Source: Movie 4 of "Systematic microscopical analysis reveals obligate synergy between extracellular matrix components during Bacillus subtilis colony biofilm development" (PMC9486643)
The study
The authors use time-lapse confocal microscopy to follow colony biofilms on agar from deposition of founder cells onwards, comparing wild-type NCIB 3610 with mutants lacking single extracellular matrix components or a pair of them.

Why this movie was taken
It belongs to the earliest imaging set, covering roughly the first 10 h. The strain is the tasA deletion, lacking the matrix fibre protein TasA. A 1 µl drop was dried on MSgg agar; drying leaves a patch of founder cells with a dense rim, the 'coffee ring'. About 20% of cells constitutively express GFP (shown in grey) and 80% are unlabelled, to give contrast in dense biomass. Single panel, 10x objective, 30 °C; the methods give z-stacks every 10 min. Printed clock: 0h:30m to 10h:40m. Scale bar 100 µm.

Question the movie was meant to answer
How do founder cells lacking TasA behave on the agar in the first hours after deposition, inside and around the coffee ring, and how does the GFP signal change over time?

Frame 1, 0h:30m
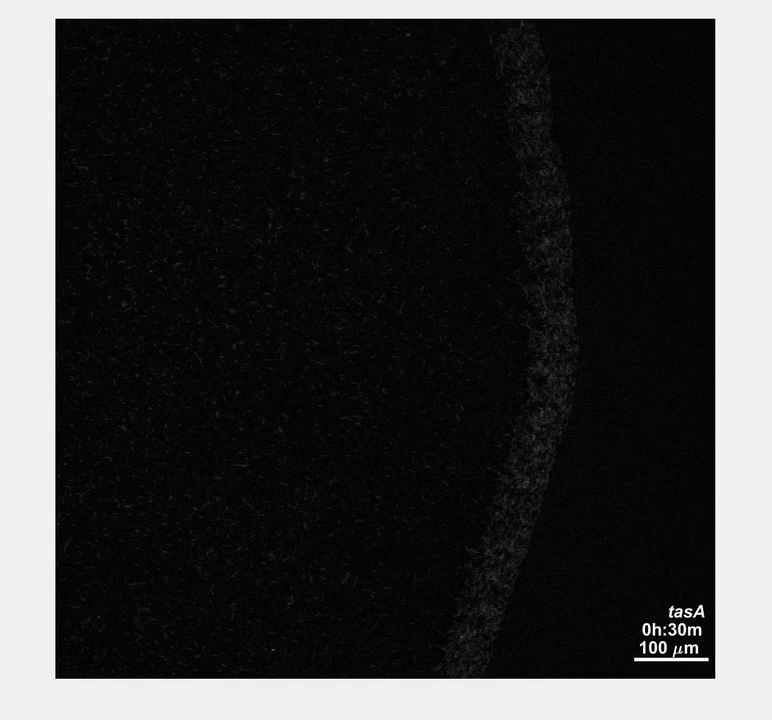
The founder population of a *Bacillus subtilis* colony has just been laid down on MSgg agar, and evaporation has already sorted it. Outward flow in the drying drop carried cells to the pinned edge, packing them into a coffee ring roughly 60–80 µm wide, while the interior kept scattered single rods or short chains and the agar outside appears empty. Only about one cell in five carries constitutive GFP, so the dark gaps in the ring are probably filled largely by unlabelled siblings, and true density is several times what shows.

From other work, such founders adapt to the new medium, then grow, often as chains of unseparated cells, and differentiate: some swim by flagella, while others switch on matrix genes for exopolysaccharide, the hydrophobin-like BslA and TasA, whose fibres help bind cells together. These cells cannot make TasA, so the movie probes whether early growth, movement and spreading from the ring need it.

At 30 minutes the cells have probably barely begun growing. Their GFP is uniformly faint, perhaps because little reporter has accumulated after the pre-culture or drying stress; the promoter being constitutive, later brightening could reflect biomass, physiology or both. One frame cannot show whether any cells are motile.

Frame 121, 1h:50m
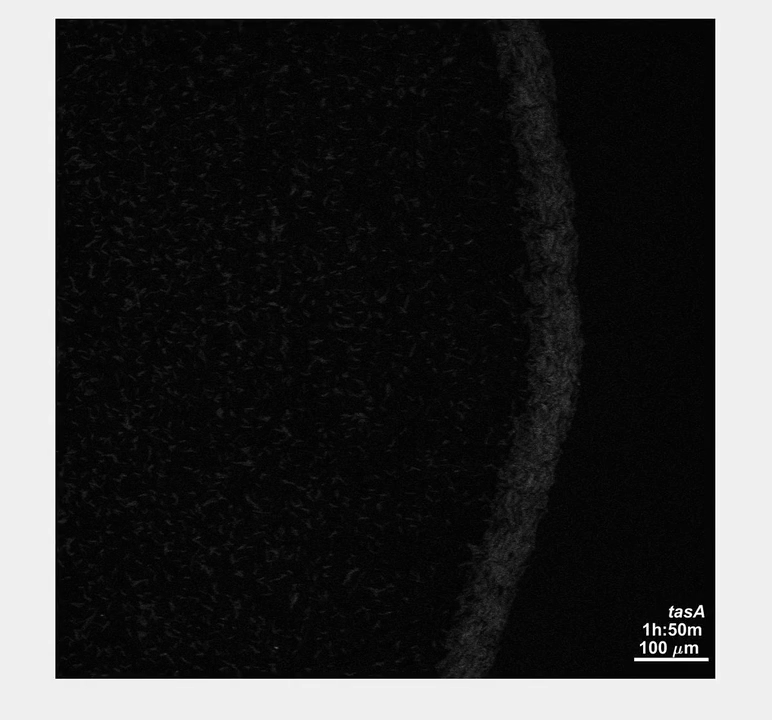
The founders are growing, so losing TasA does not stop growth from starting. Across the interior, the short rods of 0h:30m have become longer, often curved filaments, probably chains of daughters that divided without separating, though septa cannot be resolved here. The lengthening is already under way by 0h:50m and continues steadily: typical labelled objects go from about 6 to 10 µm, and the agar they cover more than doubles in 80 minutes, so any lag was largely over soon after recording began. The scattered cells keep their arrangement, which favours growth in place over wholesale swimming, but frames 10 minutes apart could miss fast-moving cells.

In the coffee ring, the same elongation closes the gaps between labelled cells, turning a speckled band into a nearly continuous one. Its outer edge shifts by only 7–8 µm, part of it drift, and the agar beyond stays empty; growth is probably filling and pressing on the packed rim before it can expand.

Individual cells brighten only slightly, so the rise in ring GFP probably reflects more labelled biomass, with reporter synthesis roughly keeping pace with dilution by growth.

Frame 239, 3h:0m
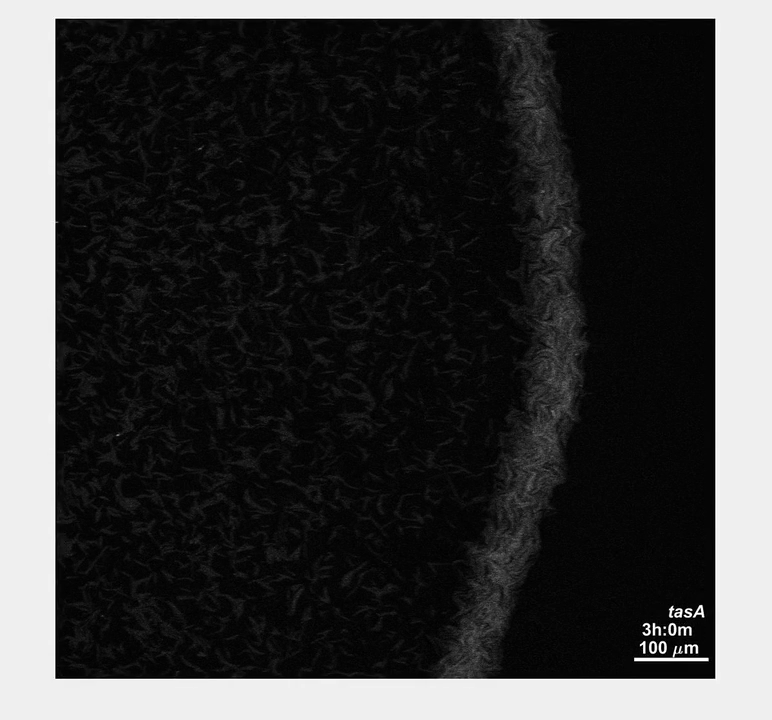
The tasA mutants are now in sustained growth, and their chains are getting crowded. In the interior, thin filaments have lengthened and many have widened into curved or spindle-shaped bundles, probably sister chains that folded or slid alongside one another. Most patches grow where their founders landed, so local growth still explains the pattern better than swimming, and this early side-by-side packing evidently does not require TasA fibres.

In the coffee ring, elongating cells have reorganised the speckled band into bent, swirling domains of aligned filaments, clearest from about 2h:30m. Chains confined by neighbours probably buckle under their own growth pressure. The outer edge becomes jagged as short tufts poke out, yet it advances only about 5–10 µm, so much of the new biomass probably packs into gaps or stacks upward, which this view cannot separate.

The ring's GFP rises gradually while interior cells stay faint, consistent with denser, thicker labelled biomass, though more reporter per cell cannot be excluded.

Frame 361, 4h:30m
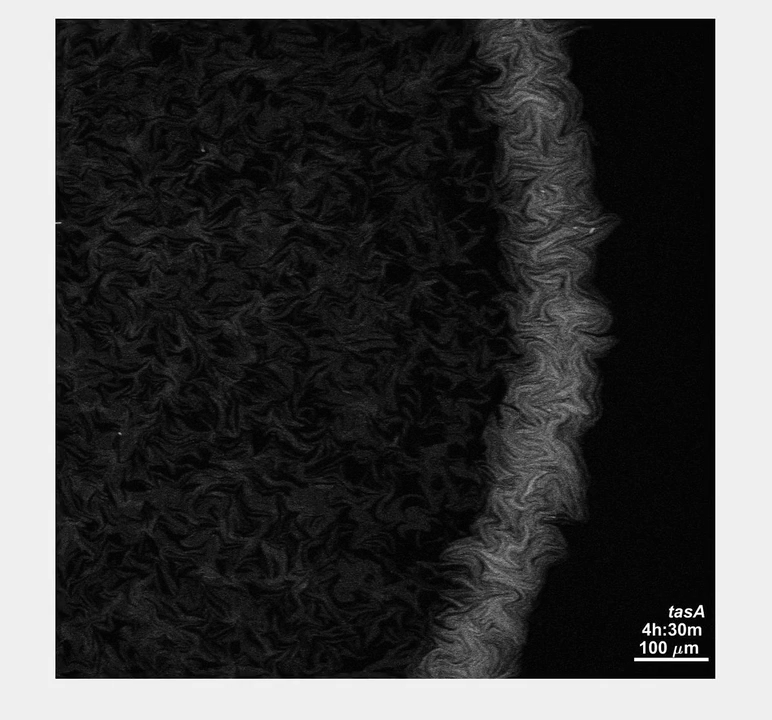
The *tasA* mutants have begun expanding the coffee ring as well as packing it. The ring widens from roughly 90 to 130–140 µm, moving inward as well as about 25–35 µm out over the bare agar, with most of the advance after about 3h:30m. Chains on its inner side shift inward at about 1 µm per 10 minutes while those on its outer side move outward, so the ring pushes both ways from its middle. The short tufts grow into broad lobes separated by notches, with chains looping back along their margins. Long chains anchored among neighbours probably elongate, buckle and push folds outward, so early expansion looks growth-driven and does not require TasA. No detached cells appear beyond the front.

Inside the ring, chains form larger swirls with fine striations, probably labelled lineages lying beside unlabelled ones. Interior bundles have lengthened and merged into a nearly continuous mesh. The sparser zone just inside the ring fills more slowly, probably because fewer founders landed there.

GFP more than doubles in the ring and nearly triples in the interior, which is still only about a quarter as bright. Interior strands themselves brighten by about a quarter, so most of that rise comes from chains covering new agar.

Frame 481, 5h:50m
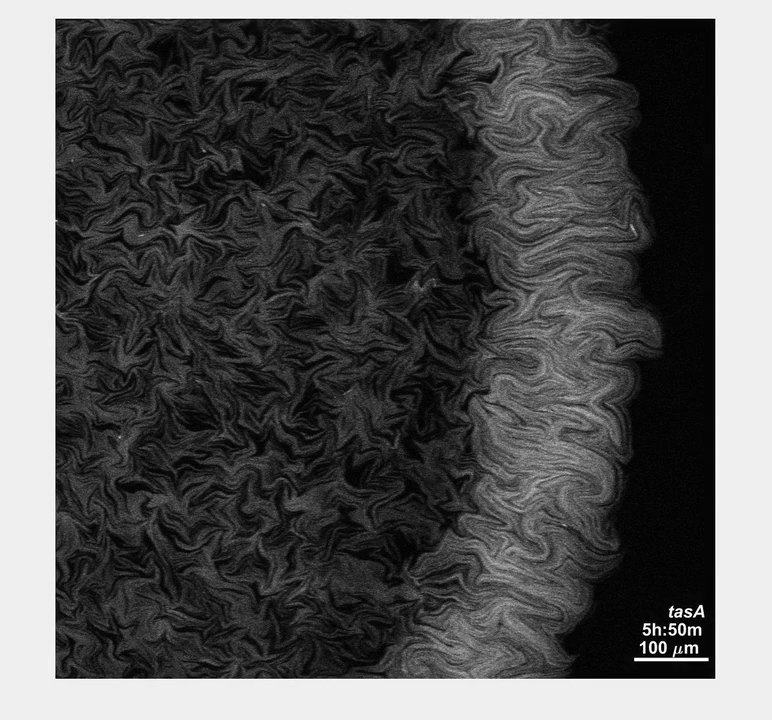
The *tasA* mutants now expand the ring faster, and growth inside it carries both edges. The front gains about 45–70 µm in 80 minutes, speeding from roughly 35 to 50 µm/h, while the inner edge moves 20–35 µm inward, giving a width near 220 µm. Chains outside the ring's middle flow outward, increasingly fast toward the margin; those inside it flow inward, squeezing the sparse border zone; the middle stands still. Growth throughout the ring would spread it this way. One unusually bright stretch of chain near a lobe tip lengthens from about 9 to 15 µm while travelling about 55 µm outward and turning with its lobe. It is therefore growing, and along with folds that keep their neighbours, this suggests that proliferating chains push as a connected mass rather than swim out singly. Such early cohesion evidently does not need TasA; chain linkage and crowding may provide it, perhaps with exopolysaccharide.

Neighbouring lobes meet and their notches close into seams, while folds swing toward the radial direction, probably drawn out by outward flow.

Interior bundles thicken and crumple, narrowing the dark spaces, though some remain. Interior GFP rises about 2.4-fold against 1.6-fold in the ring; thicker biomass or more reporter per cell could explain it.

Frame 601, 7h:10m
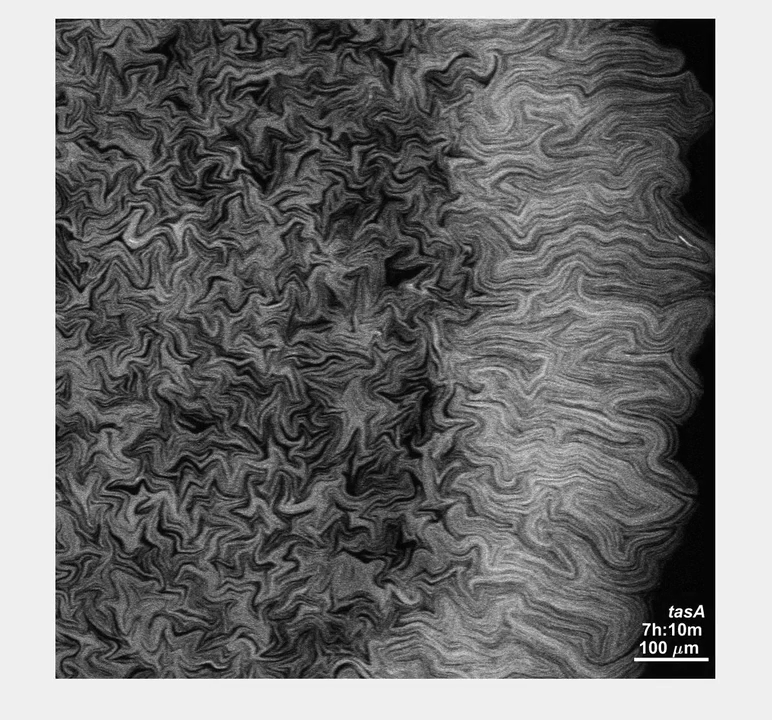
The *tasA* mutants' front is still accelerating, to about 65 µm/h. It gains about 70–95 µm here, slightly faster in the last 40 minutes than the first, and its leading lobes now reach the edge of the view. With the inner edge creeping inward, the ring is roughly 330 µm wide. Outward movement fades gradually from the margin to zero about 190 µm behind it, against about 90 µm at 4h:30m, so a widening belt of growing biomass now pushes the front. The bright chain segment rides about 70 µm outward, roughly 30–40 µm behind the margin, and lengthens to about 24 µm. Its brightness per length does not fall, so this lineage makes reporter at least as fast as growth dilutes it. Flow draws folds into long, wavy radial strands, while chains loop around the lobe margins and notches persist as seams.

Interior landmarks barely move except beside the ring, where the inward push compresses them. Chains crumple into tighter zigzag bundles and narrow most dark spaces, although a few clefts near the ring persist.

GFP rises in both regions, proportionally more in the interior, narrowing their contrast further. Because already crowded bundles also brighten, lateral filling alone cannot explain it. Upward stacking, more reporter per cell, or both probably contribute.

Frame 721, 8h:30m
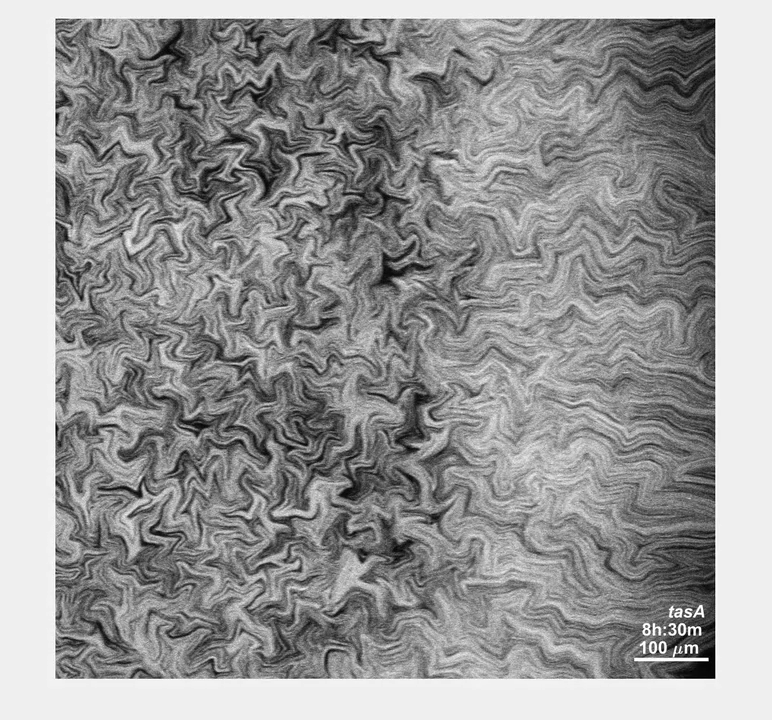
The *tasA* mutants have carried the front almost entirely out of view, leaving bare agar at only one corner. Stretches still visible until about 7h:50m advance at roughly 65–70 µm/h, little faster than just before 7h:10m, so the acceleration appears to be levelling off, although only lagging stretches can be followed. Folds near the ring's inner side hardly move, while those closer to the margin travel outward and the bright chain segment leaves the view. This gradient suggests that growth across a broad zone adds up to push the margin. Biomass at any one place also slows as the front moves away from it, and strands there become wavier, probably because chains elongate faster than the flow can stretch them straight.

Interior chains stay in place and tighten their zigzags, closing most dark spaces except a few clefts beside the ring. Even these now lie above the level of bare agar, so some may hold unlabelled cells beneath or beside labelled ones.

GFP climbs sharply in the interior, to about three-quarters of ring level, blurring the boundary. Packed bundles brighten too, so stacking, greater reporter content per cell, or both probably contribute. The outermost ring stays dimmer, perhaps because biomass there is thinner or younger.

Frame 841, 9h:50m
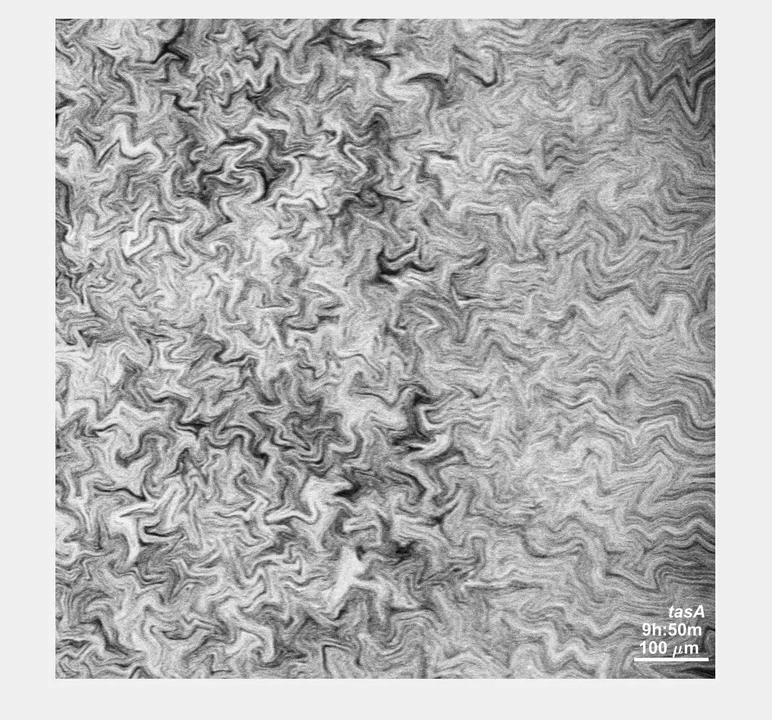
The *tasA* mutants have now covered the whole view. The last bare corner fills by about 9h:10m, so the front can no longer be followed. Behind it, outer-ring strands that had been flowing outward now mostly fold: gentle waves deepen into tight pleats and zigzags while outward drift drops to under 2 µm per 10 minutes. Chains there are probably still elongating faster than drag from the agar and surrounding biomass lets them move, so they buckle as interior chains did earlier; in other chaining *B. subtilis* on agar, friction localises such buckling (PMC6533293).

Interior folds hold their positions and only tighten. The dark patches beside the ring shrink slightly but persist; some are probably unlabelled lineages rather than gaps.

GFP rises by about a third in the interior but under a tenth in the original ring, where it is levelling off, and several interior patches now match or exceed it. The young outer zone gains proportionally most. Because folds barely move, lateral crowding adds little: stacking, more reporter per cell, or both fit better. Fine striations lose contrast most in the interior and outer zone, as overlapping layers would produce. Losing TasA has prevented neither filling nor folding.

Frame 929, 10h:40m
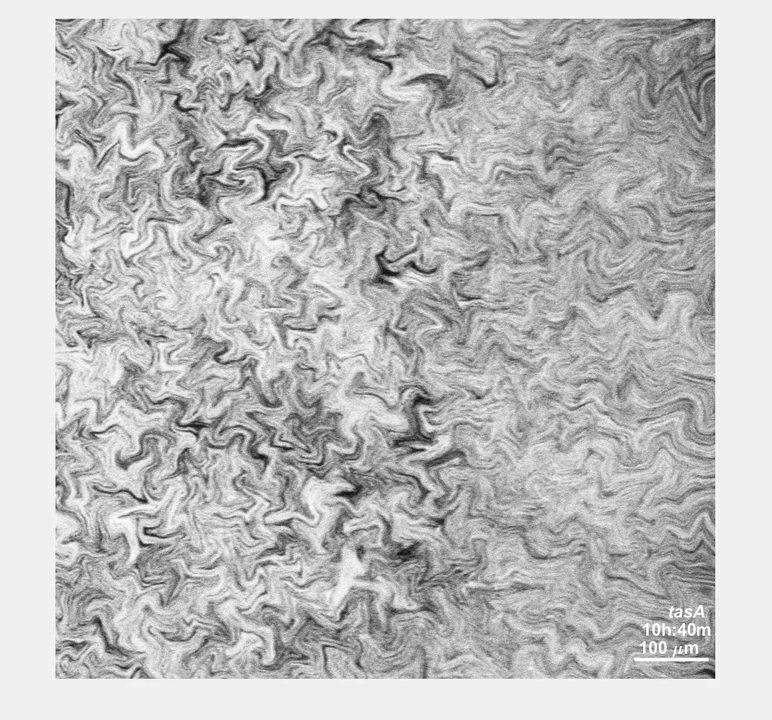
The *tasA* mutants have largely locked their chain pattern in place. Interior folds and the dark patches beside the ring keep almost the same shapes and positions for 50 minutes, so neighbours now probably block sideways movement. That such patches persist amid packed biomass strengthens the case that many are unlabelled lineages rather than gaps.

Only the youngest biomass, farthest from the original ring, still rearranges visibly. Its waves sharpen into narrower pleats with outward drift of about 1 µm per 10 minutes, probably because chains still elongate against growing resistance.

GFP rises most in that formerly dim outer zone, by roughly 15–20%, as expected if newer biomass is thickening. The interior gains about a tenth, and the original ring only a few per cent, so average signal is now about equal in the two. Very few places reach the display limit, so the ring's plateau is probably real. Outer striations blur further, which fits overlapping layers, but reporter content per cell remains unresolved.

Over these 10 hours, cells lacking TasA elongated, buckled, expanded as a connected mass and filled the interior. The wild type does the same in its parallel movie, with its front about an hour ahead.

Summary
A *Bacillus subtilis* colony without TasA builds itself from founders sorted by drying: a dense coffee ring around sparse interior cells. By 1h:50m the rods have lengthened into filaments, probably unseparated chains, where they landed. By 3h:0m interior chains form curved bundles and the ring's chains swirl, probably buckling under their own growth pressure. From about 3h:30m the ring pushes both ways from its motionless middle: outward over bare agar and, more slowly, inward against the interior. Its front accelerates from roughly 15 µm/h at 3h:30m to about 65 µm/h near 7h, then seems to level off, leaving the view by about 9h:10m. Folds keep their neighbours and no detached cells appear beyond the front, so growth probably drives a connected mass, drawing its folds into radial strands. Interior chains, hemmed in, crumple into zigzags almost without moving. Outer strands later pleat too. GFP is higher in the ring at first, but from about 3h rises proportionally faster in the interior, initially as chains cover agar and later through thickening, more reporter per cell, or both.

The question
The movie answers this largely. Cells lacking TasA grow inside and around the ring: interior founders lengthen in place and fill the surface (0h:30m to 5h:50m), while the ring first packs, then expands as lobes (3h:0m to 8h:30m). Collective swimming is not seen, though 10-minute sampling could miss fast single cells. GFP starts faint and brightest in the ring; the interior catches up to about equal by 10h:20m as the ring levels off. Why it rises late is unresolved, because thickness and reporter per cell are not separated. The parallel wild-type movie shows the same sequence, but its front is ahead: about 165 against 105 µm out by 5h:50m, and nearly 80 against 60 µm/h soon after. Early spread of labelled interior chains is about equally fast in both (covered area doubling in roughly 60–70 minutes), so slower proliferation need not explain the lag. Other work found similar growth rates in shaken liquid MSgg (PMC7171179). With one colony each and different founder densities, the difference is only suggestive.

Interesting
1. Interior GFP catches up with the ring's, although far fewer founders landed there. Confined cells may stack upward or hold more reporter as growth slows. The wild type does this earlier and its interior overtakes the ring, so it does not depend on losing TasA; the cause is uncertain. Measuring thickness in z-stacks, with a second constitutive reporter, would separate these.

2. Folds record mechanical history: short zigzags in many directions in the interior, long radial waves in the expanding ring. Confinement versus outward flow probably explains this; I am fairly confident. Varying agar stiffness or chain length (for example with autolysin mutants) would test it.

3. The belt of outward-moving biomass widens from about 90 µm at 4h:30m to 190 µm at 7h:10m, so more growth adds up to push the front. Yet speed rises less than width, perhaps because older biomass thickens or slows. A bright chain segment riding roughly 30–40 µm behind the front more than doubles in length between 4h:30m and 7h:10m, direct evidence of growth there. Surfactant or osmotic spreading could still contribute; I am moderately sure. Testing surfactin and exopolysaccharide mutants would discriminate.

